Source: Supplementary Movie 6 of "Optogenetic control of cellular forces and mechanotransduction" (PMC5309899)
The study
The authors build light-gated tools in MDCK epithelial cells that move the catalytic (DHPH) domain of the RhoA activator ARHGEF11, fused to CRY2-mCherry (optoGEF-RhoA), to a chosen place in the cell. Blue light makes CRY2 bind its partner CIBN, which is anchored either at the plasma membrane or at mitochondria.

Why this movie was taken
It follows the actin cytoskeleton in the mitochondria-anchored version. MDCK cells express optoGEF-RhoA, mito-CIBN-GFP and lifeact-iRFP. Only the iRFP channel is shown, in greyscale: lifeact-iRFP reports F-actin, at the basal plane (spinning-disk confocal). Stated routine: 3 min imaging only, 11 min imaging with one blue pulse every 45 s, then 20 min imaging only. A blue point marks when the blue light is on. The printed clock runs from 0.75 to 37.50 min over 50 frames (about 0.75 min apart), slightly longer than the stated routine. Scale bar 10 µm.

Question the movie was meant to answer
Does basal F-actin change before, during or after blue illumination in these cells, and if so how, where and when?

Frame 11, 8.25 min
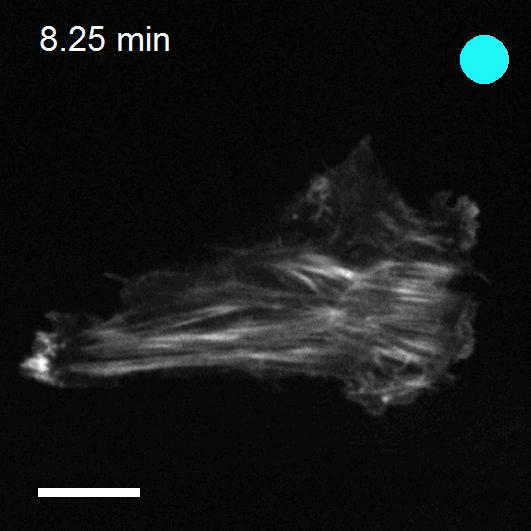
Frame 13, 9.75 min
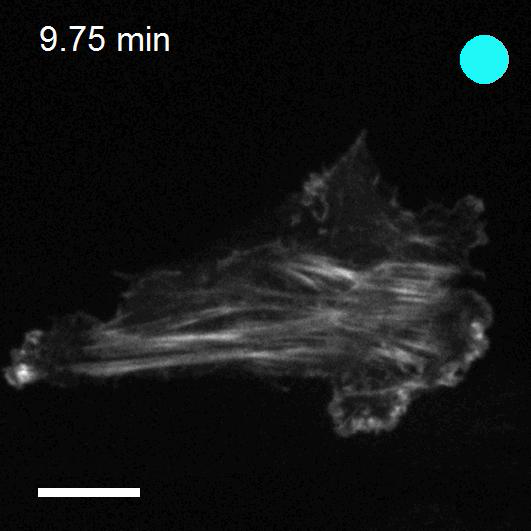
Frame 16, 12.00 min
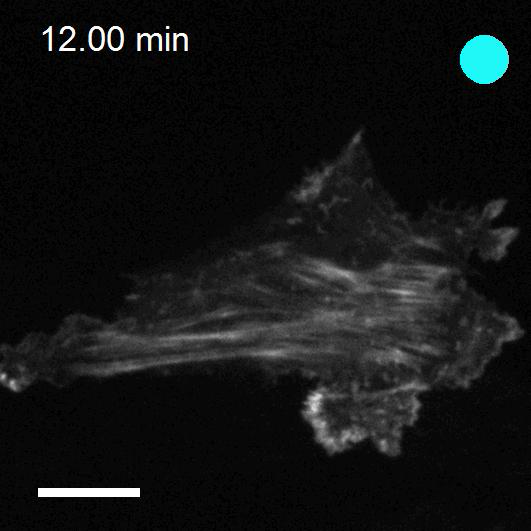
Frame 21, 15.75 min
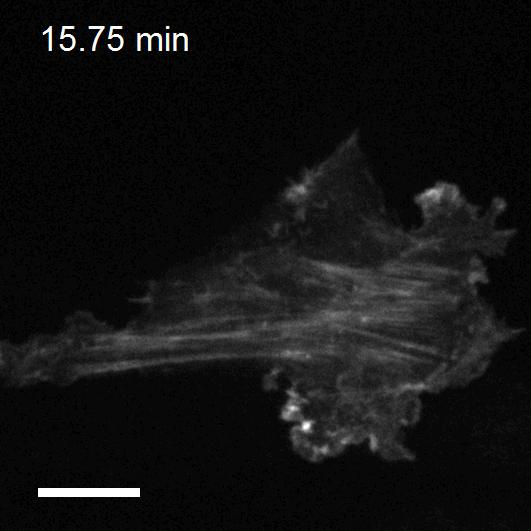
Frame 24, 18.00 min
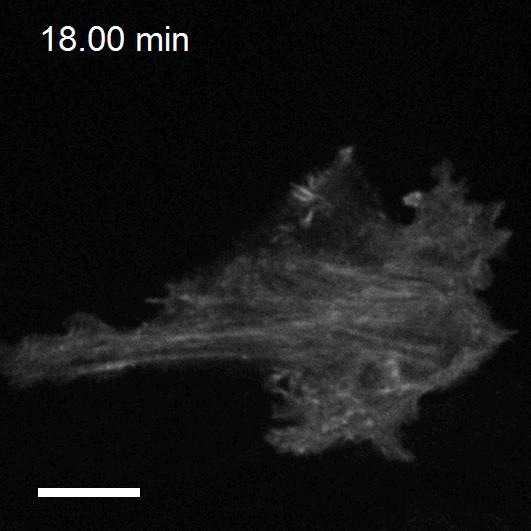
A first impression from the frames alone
Remnants of old actin structures may seed the new bundles. Seen: the thin bundle along the former lower edge fades over most of its length, but a segment stays visible at the corner beside the broad edge through 15.00-18.00 min. A short bright streak occupies nearly the same place at 19.50 min and grows into one of the brightest new bundles by 24.75-27.75 min. The central node also dims without fully vanishing, and a new node appears within about 1-2 um of it by 21.75 min. The bright bundle near the base of the peaked lobe does not return in its old place, so any memory is selective. Inference: surviving filaments, crosslinkers or adhesions could template reassembly. This refines the note that the edge bundle disappears.

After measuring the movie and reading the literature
One surviving actin bundle re-brightens after relaxation
In one cell, when contractile signalling is lowered with light for about 11 minutes and then returns, one corner actin bundle never quite disappears and becomes one of the brightest on recovery, and 10 of the 25 brightest recovered spots trace back to leftovers, but it is untested whether leftovers cause the rebuilding.

What cannot be settled comes first. This is one cell and one light cycle, without myosin, crosslinker or adhesion label, so whether remnants cause reassembly is untested. The nearest available test, return of vinculin sites after the same relaxation, was negative in the one cell available.

Moving the RhoA activator to mitochondria makes this cell lose most basal bundles and spread ruffling lobes. Three claims need separating.

The corner. A bundle inside the lower edge exists before light, when it is unremarkable. It brightens briefly, moves outward by 0.8 µm as the lobe spreads, loses its western part and dims, but its corner segment never vanishes: band signal 138, then 82, then 148, with darker flanks. Tracked through the trough it stays at least three cell standard deviations above its surroundings. The proposed refutation, decay to mesh level, fails. But nothing new is seeded here; one bundle thins and is reinforced. A ruffle and an arc disturb some frames without changing the sequence.

The node. The new focus arises 1.8 µm from the old one in a place at mesh level two frames earlier, a distance expected by chance. A weak remnant of the old node persists beside it, so a link is not excluded, only unsupported.

The whole cell. Ten of the 25 brightest recovered peaks (eight distinct bundles) trace back through the trough above two standard deviations; seven do not. Looking forward, 14 of 25 remnants end bright against 39% of random points, a weak effect. Shifted controls support overlap when contrast is locally normalised, but raw contrast (p 0.11 for pre-light against recovery) and ridge maps (r 0.03-0.09) do not. The array partly persists and is largely rebuilt.

The simplest account is incomplete disassembly, in line with the paper's averages: basal actin falls to about 57%, not zero (Fig. 3d), and traction also falls only partly (Fig. 2j). A concave corner may add tension, but only one of six measurable notches holds a strong bundle. Blebbistatin-washout work already showed bundles reappearing at concave edges, and fibres are known to form both from precursors and de novo. The source paper reports disappearance and reversibility, and Fig. 3c shows faint fibres left in this cell, but position is not discussed in what I read.

Repeated light cycles in many lifeact cells, with shifted controls fixed in advance, would decide it.

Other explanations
1. Shape-determined site: tension gathers at the concave corner. For: the bundle stays at the notch to 37.5 min and was not special before light. Against: it predates the lobe (f5-9), and of 6 measurable notches at f33 only this one has strong contrast within 2.5 µm (5.6 SD; others 1.1-2.1; a seventh gave no value), so concavity alone is not enough. 0.15 as main cause; may cooperate.
2. Chance overlap in a dense parallel array. For: node distance; raw tests p 0.087-0.11; weak forward effect. Against: unbroken corner track; z 3-4 with normalisation. 0.05 for the corner, about 0.3 for the cell-wide pre-to-post overlap, about 0.6 for the node.
3. Ruffle or arc mistaken for the streak. For: they cross the box at f11-15, f19, f22-25. Against: straight band visible at f16-18, f20-21 and after f26. 0.05; extra actin from the arc is untested.
4. Focus, bleaching, display. Bleaching cannot make a recovery and background is flat; small focus change not excluded. 0.02.

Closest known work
Nearest: PMC3396643 (opened). After blebbistatin washout bundles first appear as concave arcs at edges and lamellipodium bases and become straight fibres; overall pattern roughly normal by 15 min. Same: recovery from contractile inhibition, concave edges, time scale. Differs: disassembly described as complete, drug, no comparison of old and new positions in the passages read. Left as new: one tracked bundle that survives a light-driven relaxation and brightens, in one cell.
PMC7877910 (opened): stress fibres form de novo from cortex, sometimes reusing adhesions or actomyosin structures, while ventral fibres come from precursors. Same two routes; no relaxation cycle.
PMC5477492 (opened): RhoA activation, zyxin-dependent elasticity of intact fibres; no de novo fibres from RhoA alone. No disassembly.
PMC3767655 (opened): ROCK inhibition removes adhesion proteins at different rates; washout positions not in passages read.
PMC4714978 (search result only, not opened): arcs fuse into ventral fibres.

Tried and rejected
Ridge-map correlation over all lags: works without light (r 0.37-0.70), near zero across it. Raw shared-shift null and independent local null disagree on pre-to-post overlap (p 0.11 against p<0.001); the independent null understates variance because peaks cluster along bundles, so I preferred the locally normalised shared-shift test, chosen after seeing the others; its p values are approximate and not corrected for several tests. Track test: random tracks do not start on peaks, so backward enrichment is inflated; the forward version is weaker. Notch test: one of 7 notches gave no value. Rejected: a new seed at 19.5 min (it is the old bundle). Not supported: the node as a seed. My first report said the corner contrast was 'always over three SD'; that holds for f17-33, but it was 2 SD before light. A check lost its printed output and a check stopped after its first table; both were redone.

